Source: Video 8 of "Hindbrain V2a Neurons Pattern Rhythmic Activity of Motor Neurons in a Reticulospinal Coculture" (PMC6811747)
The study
The authors sort two excitatory mouse neuron types, HB9:GFP+ spinal motor neurons made from embryonic stem cells and Chx10:CFP+ V2a neurons from E12.5 hindbrain. They grow them alone or together on cortical astrocytes and record spontaneous activity with electrode arrays, patch clamp and calcium imaging.

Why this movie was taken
It is the drug step of a before / drug / washout series on one type of coculture. The AMPA receptor blocker CNQX (40 µM) was added to the bath and left 5 min before imaging. Cells are loaded with Rhod-3, a calcium dye (brighter when calcium rises), shown in grey in a single widefield panel. Green boxes are regions measured on HB9+ neurons; the cyan box is on a Chx10+ neuron. Astrocytes also lie in the culture. The caption says each pixel's minimum was subtracted, though plenty of static background remains visible in the frames. The clip covers 8–38 s of an 80 s recording, 301 frames, so about 0.1 s per frame. No scale bar or clock is visible.

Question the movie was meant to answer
What spontaneous calcium activity, if any, do the boxed HB9+ and Chx10+ neurons show with AMPA receptors blocked?

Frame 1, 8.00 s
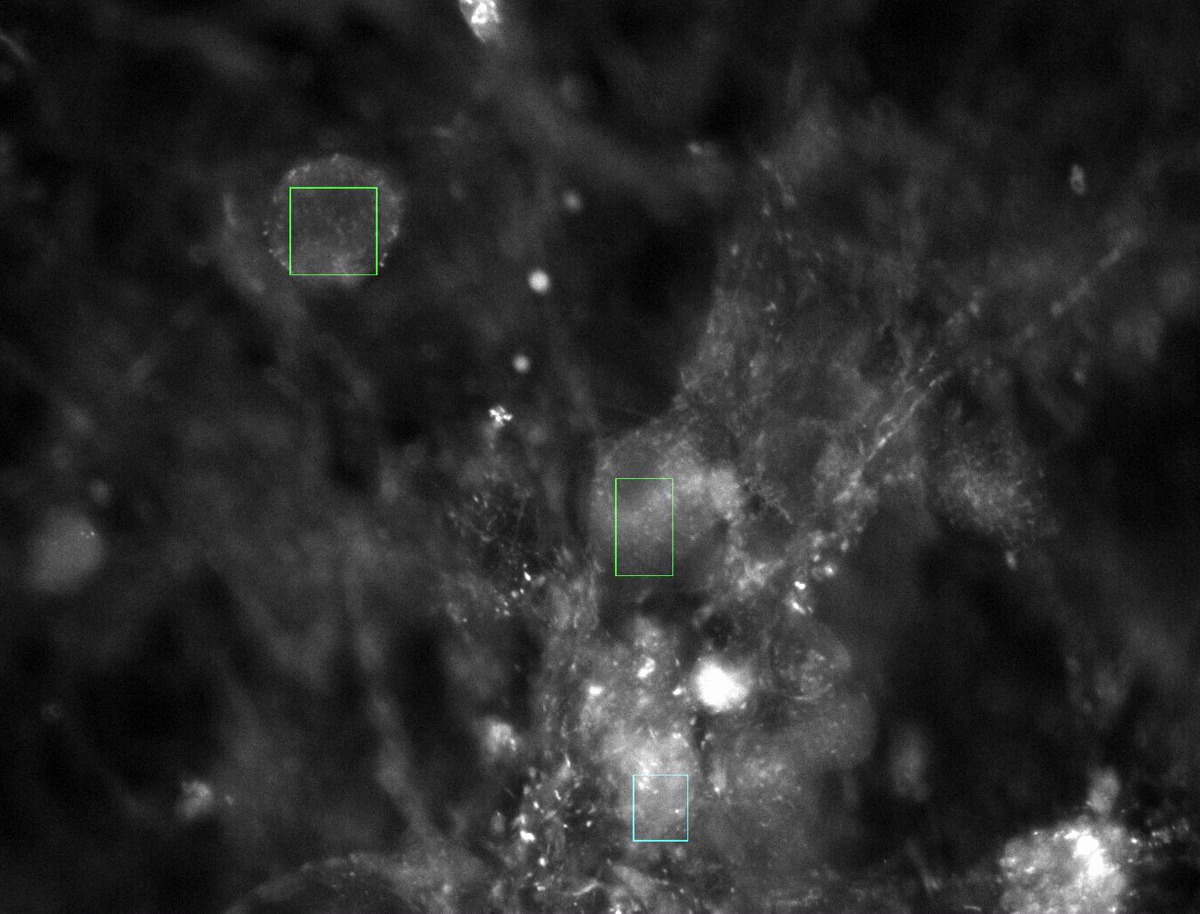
This coculture is a small, purely excitatory circuit: HB9+ spinal motor neurons and Chx10+ hindbrain V2a neurons growing on cortical astrocytes. V2a neurons release glutamate, and motor neurons release acetylcholine and, in other work, some glutamate. Normally, glutamate opens AMPA receptors on the next cell, the depolarization triggers spikes, and voltage-gated calcium channels let calcium into the soma. Rhod-3 would report a burst as a quick rise and a slower decay, shared across cells when recurrent excitation recruits them together. CNQX blocks AMPA receptors (and kainate receptors), so it tests whether activity depends on that fast drive. Intrinsic firing, cholinergic or residual NMDA transmission, and astrocyte calcium release from internal stores could all persist.

Five minutes into the block, the boxed HB9+ somata, one lying apart and one at the edge of the cell cluster, hold dim, fairly even signal, while the Chx10+ neuron sits in a brighter, crowded part of that cluster. One frame cannot separate resting calcium from dye loading, so none of these levels shows firing. The broad, textured sheet beside the cluster is probably astrocyte, crossed by thin beaded processes. Its specks and short threads suggest dye held in mitochondria or other organelles, and the brightest compact bodies may be overloaded or dying cells.

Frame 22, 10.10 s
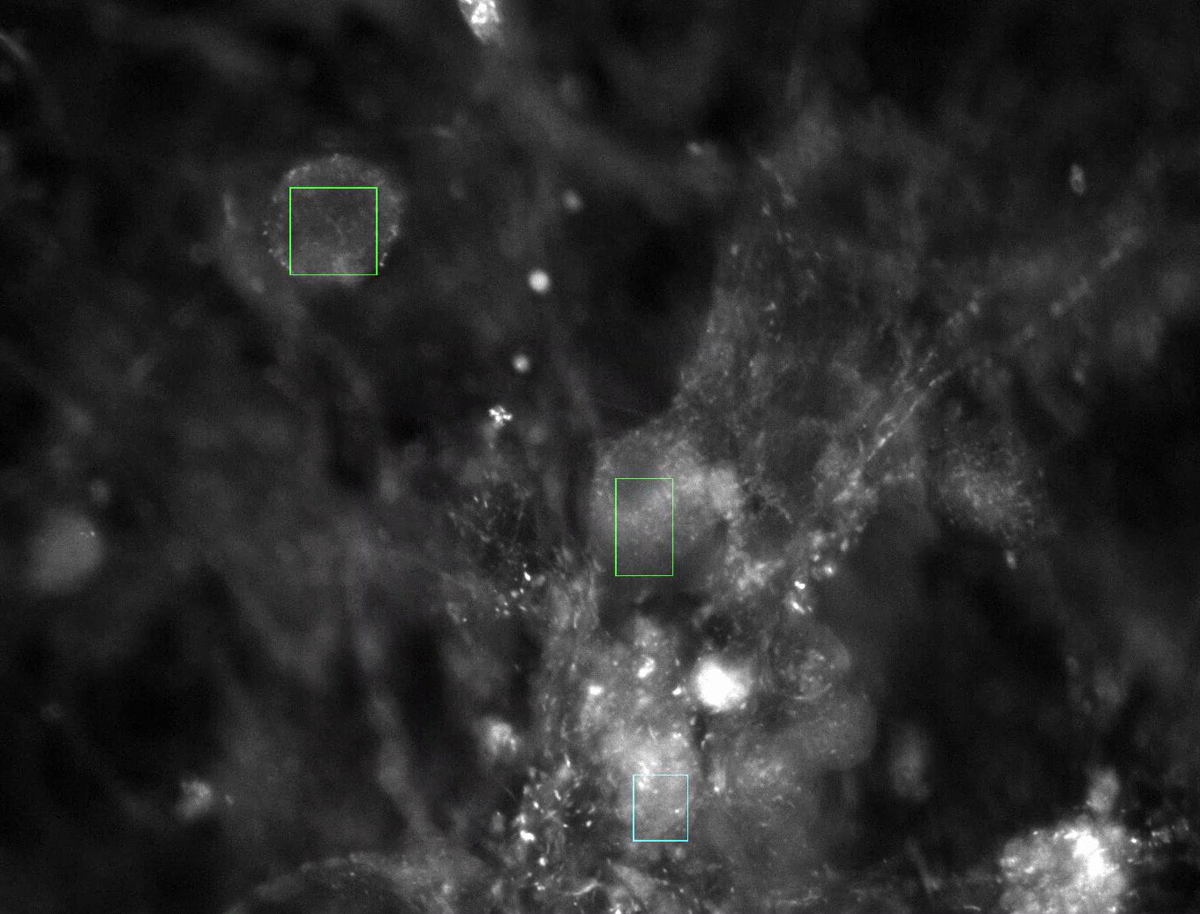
One motor neuron fires despite the block. The HB9+ soma at the cluster edge makes a quick calcium transient at about 9.6 s: Rhod-3 signal rises about 5% within 0.2 s, then halves in roughly half a second. The whole soma and the base of its processes brighten, as expected when spikes open voltage-gated calcium channels. A branched neurite beyond the sheet flashes with it, by about 20%, so it is either part of this cell or belongs to a partner that fires with it. The isolated HB9+ soma and the Chx10+ neuron show no matching rise, so this is not a shared network burst. CNQX leaves intrinsic pacemaker firing and non-AMPA inputs able to drive a single cell.

The probable astrocyte sheet is meanwhile losing calcium. Its signal falls by roughly 10–15% over these 2 s, and a separate, blurred patch near the branched neurite fades too. A smooth decline over seconds suits glia clearing calcium from a response that began before the clip, by SERCA refilling of stores and export. The bright compact bodies hold nearly steady, probably as trapped dye.

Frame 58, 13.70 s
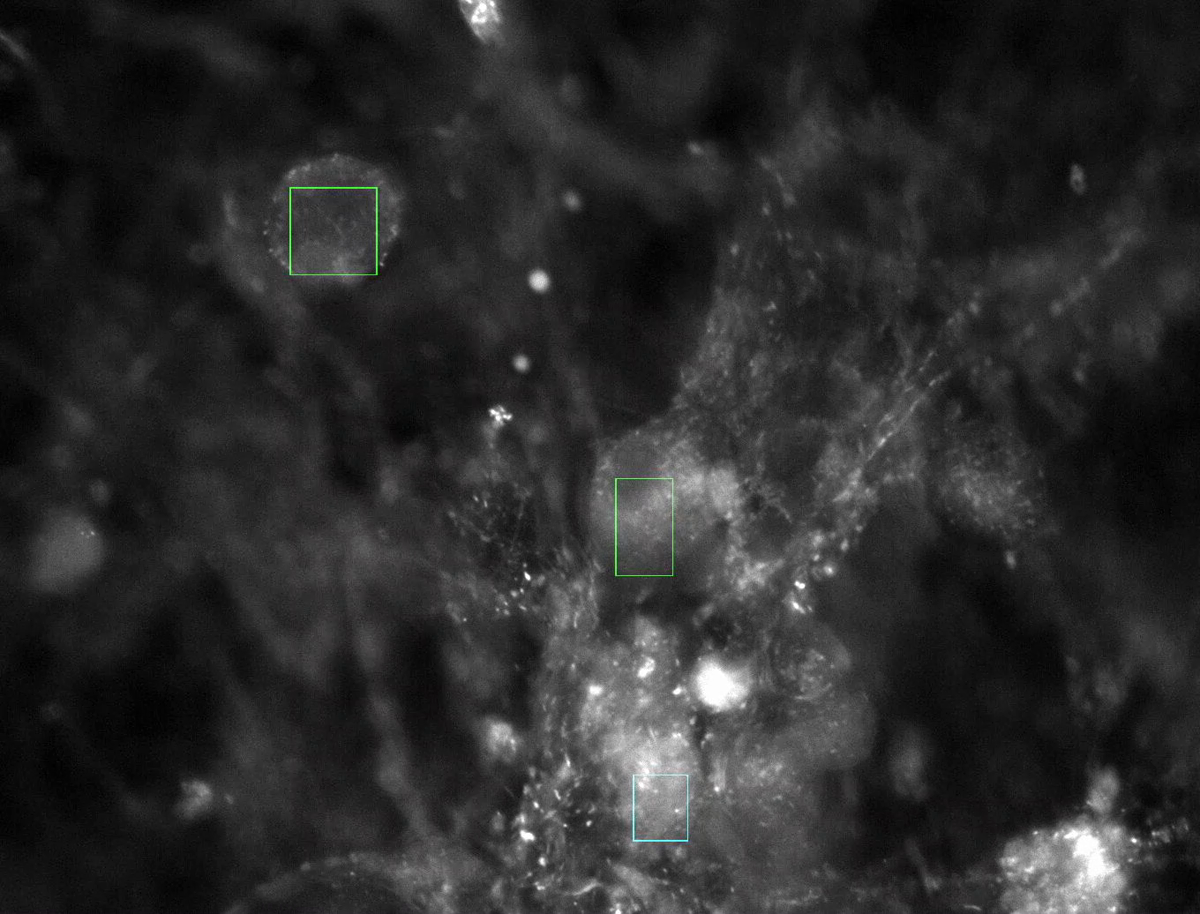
The cluster-edge HB9+ motor neuron fires again at about 12.6 s, 3 s after its first event. Its soma rises about 4% and decays over the next second, and the branched neurite flashes within the same tenth of a second. Repeated pairing makes a chance match unlikely. The neurite could be a continuation of this cell or a partner coupled by gap junctions, which join rodent motor neurons around birth (PMC4395398), or by a synapse that does not need AMPA receptors. The isolated HB9+ soma and the Chx10+ neuron stay flat, so firing is not recruiting the boxed cells together.

A short beaded process in the cluster, near the Chx10+ neuron, flashes on its own at 13.1–13.4 s by about 12%. Its beads brighten together and fade within a second, as in an axon carrying a spike or short burst, while the HB9+ soma is still relaxing. At least one other neurite therefore remains excitable under CNQX.

The probable astrocyte sheet and the blurred patch beyond it continue to fade, so the glial response is still being cleared.

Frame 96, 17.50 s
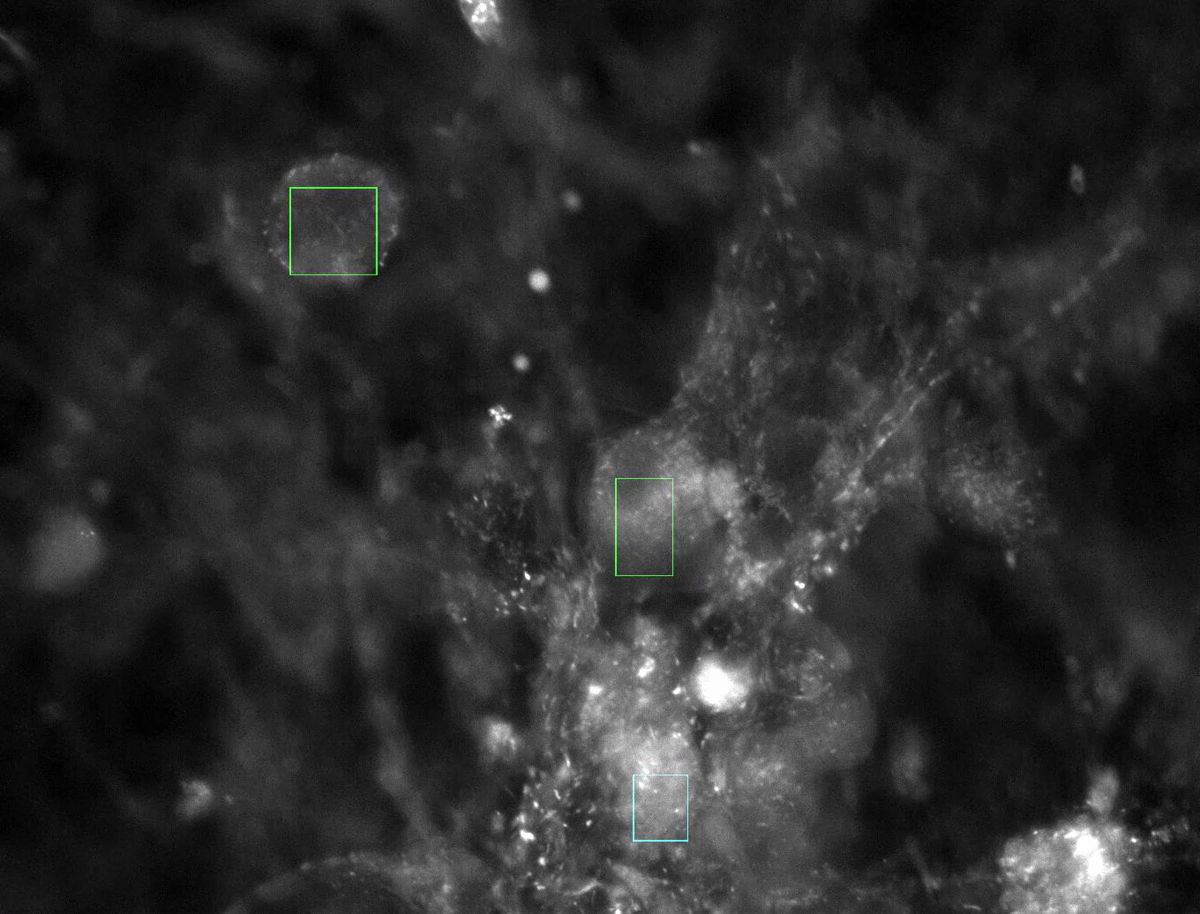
The same HB9+ motor neuron fires a third time, at about 16.3 s, again with its branched neurite and again without the isolated HB9+ soma. Its intervals are now 3.0 and 3.7 s. Slow, irregular single-cell firing fits an intrinsic drive: in rodent spinal cord slice cultures, CNQX abolished network bursts but left asynchronous firing at about a third of electrodes, and riluzole, which blocks persistent sodium current, removed it (PMC7198714). Such a current is a good guess here, though residual NMDA or cholinergic input could do the same. In other neurons, magnesium keeps NMDA receptors mostly shut near rest, so losing AMPA depolarization would weaken that route too.

A rounded cell beside the Chx10+ neuron begins to take up calcium from about 14.5 s, rising by roughly 20% with small steps near 15.7 and 16.4 s. The Chx10+ box shows steps of only about 1% at those moments. They could be weak firing, but light from the brighter neighbour could equally produce them. The probable astrocyte sheet has settled to a steady low level by about 15 s.

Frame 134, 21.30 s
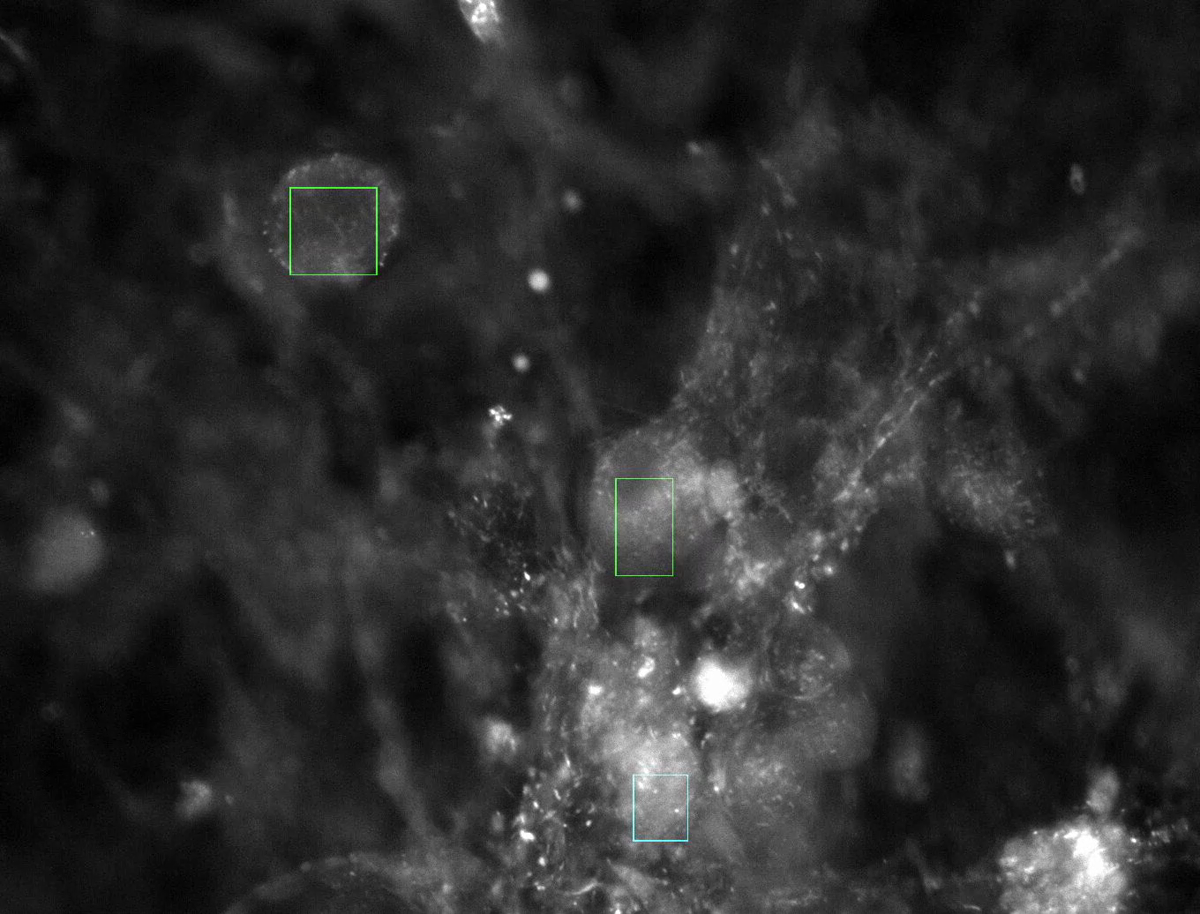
The cluster-edge HB9+ motor neuron fires twice in quick succession, at about 19.4 and 20.4 s, so its pacing is irregular. The second rise starts before the first has fully decayed, so calcium sums slightly. The branched neurite follows both. At 20.4 s more fine processes light up with the soma: a thin fibre arcing beneath it toward that neurite, and beaded ones on its other side. This could be spike invasion of more branches, or a few axons firing together onto one cell. The isolated HB9+ soma and Chx10+ neuron do not join.

Mouse motor neurons excite one another through purely glutamatergic synapses (PMC5851534), so with AMPA receptors blocked this cell's spikes would be expected to recruit neighbours poorly.

Slower calcium signals continue nearby. The rounded cell beside the Chx10+ neuron peaks at about 19 s and starts to recover. A small cell next to the firing soma begins a smooth rise at 19.1 s and reaches about 20% by 21.3 s. Such a two-second climb suits store release, perhaps in a glial cell, better than a spike.

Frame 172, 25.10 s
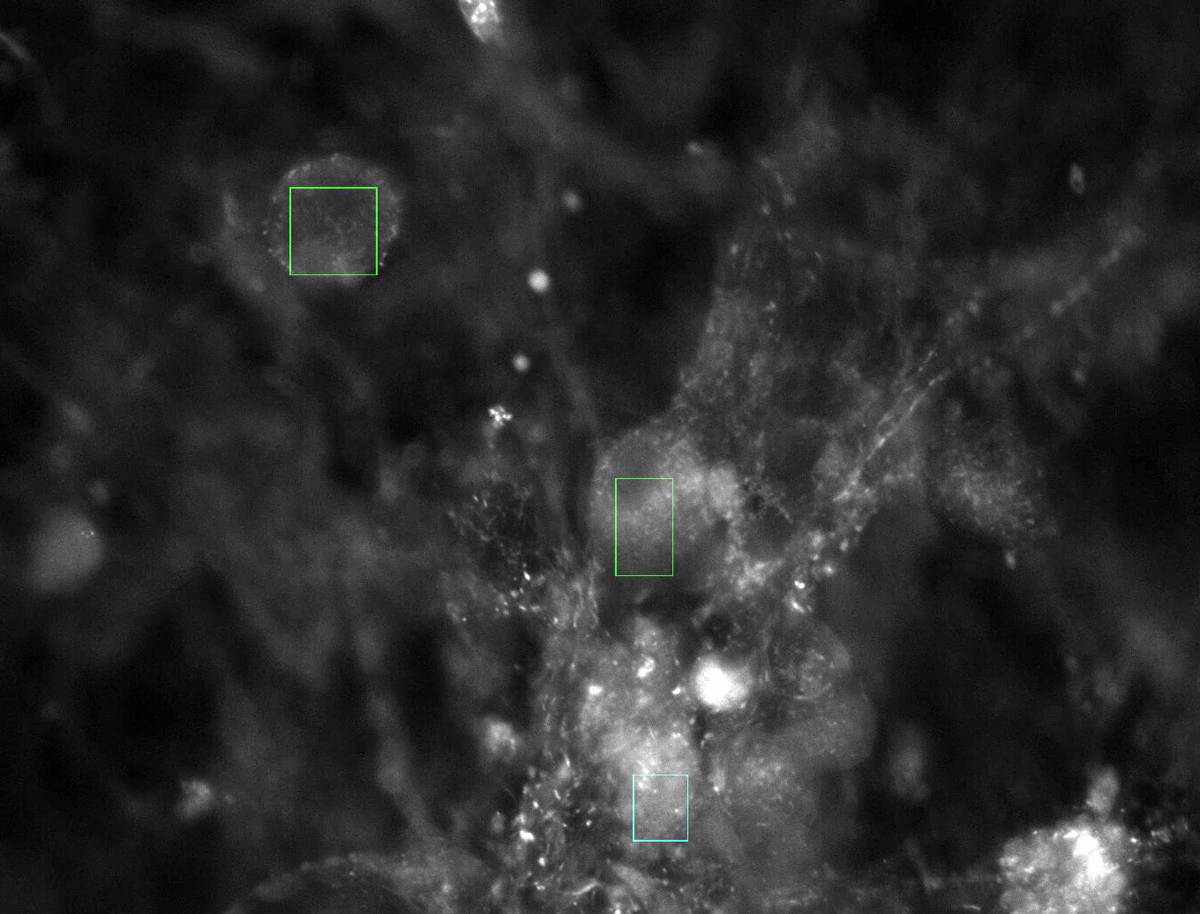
The HB9+ motor neuron keeps firing alone among the boxed cells, with transients of about 3% at 22.4 and 24.6 s, each paired with the branched neurite. Calcium recovers after each, so pumps and exchangers are keeping up and there is no sign of overload. The isolated HB9+ soma and the Chx10+ neuron show no matching events.

The drive could be intrinsic, but CNQX may contribute: in spinal dorsal horn neurons it evokes small currents by acting as a partial agonist at AMPA receptors bound to the TARP gamma-2 (PMC5481940). If that happens in this motor neuron, the drug could help depolarize it. This movie cannot separate the two.

The small cell next to the soma falls back to near its starting level by about 25 s, completing a slow response of roughly 6 s. The edge of the probable astrocyte sheet nearest the HB9+ soma starts to creep up from about 23.6 s, by a few percent. Glia are therefore also active under the block, on a much slower time scale than the motor neuron.

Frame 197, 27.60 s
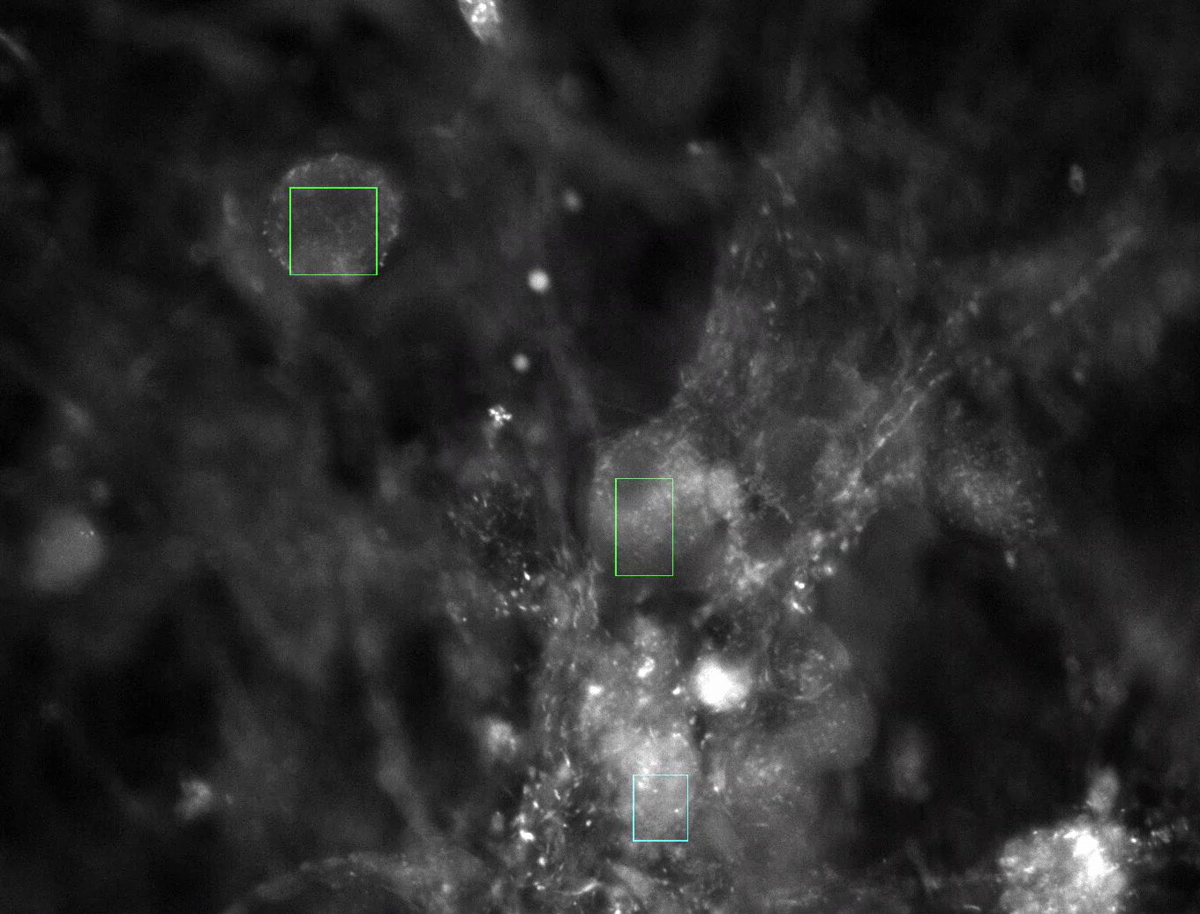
The probable astrocyte sheet starts a strong new calcium response while the HB9+ motor neuron pauses. The rise is already clear near the cluster-edge soma at about 25.1 s and reaches deeper into the sheet about 1.2 s later. By 27.6 s the near part stands about 30% above its resting level and the far part about 15%. A rounded area lags at first, possibly a nucleus or a thicker part of the cell. Specks in the sheet stay sharp, so a focus shift is unlikely.

A smooth rise spreading through one territory over seconds suits glial calcium, not spikes. In other astrocytes, IP3 receptors release calcium from the endoplasmic reticulum, spontaneously or after Gq-coupled receptors such as mGluR5 are activated. CNQX blocks neither route.

The motor neuron has not fired since 24.6 s, and the isolated HB9+ soma and Chx10+ neuron remain without a transient. The glial rise thus begins within a second of a motor neuron event, but six earlier events in this clip raised no such response in the sheet, so a direct trigger is doubtful.

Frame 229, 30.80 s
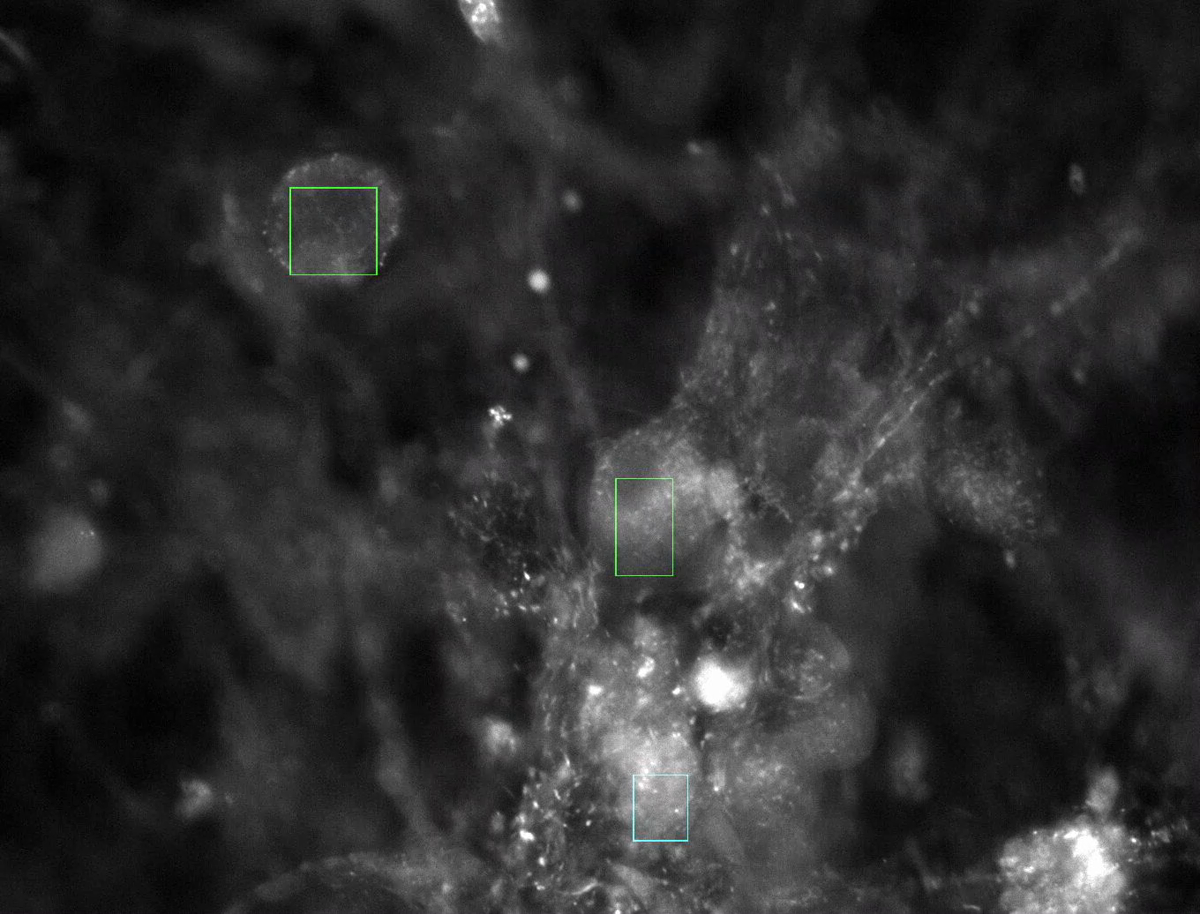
The probable astrocyte sheet reaches its calcium peak at about 29–30 s, near 40% above rest. The response has spread from the side nearest the cluster-edge soma to the far part of the sheet, where the peak comes last, and a small gap in the sheet stays dark. In other astrocytes, calcium released from the endoplasmic reticulum helps open neighbouring IP3 receptors and carries the signal through the cell, which would produce this gradual spread. The part nearest the soma is just starting to decline at 30.8 s.

The HB9+ motor neuron ends a pause of almost 6 s, its longest so far, with a transient of about 3% at 30.4 s, paired as before with the branched neurite. The pause overlaps the glial rise. Glia might have quieted the cell, for instance by taking up potassium or releasing ATP that becomes adenosine, but one overlap could be chance in an irregular pacemaker. A slow 2% climb in the soma's signal from 27 to 30 s is probably light from the sheet and surroundings. The isolated HB9+ soma and Chx10+ neuron do not fire visibly.

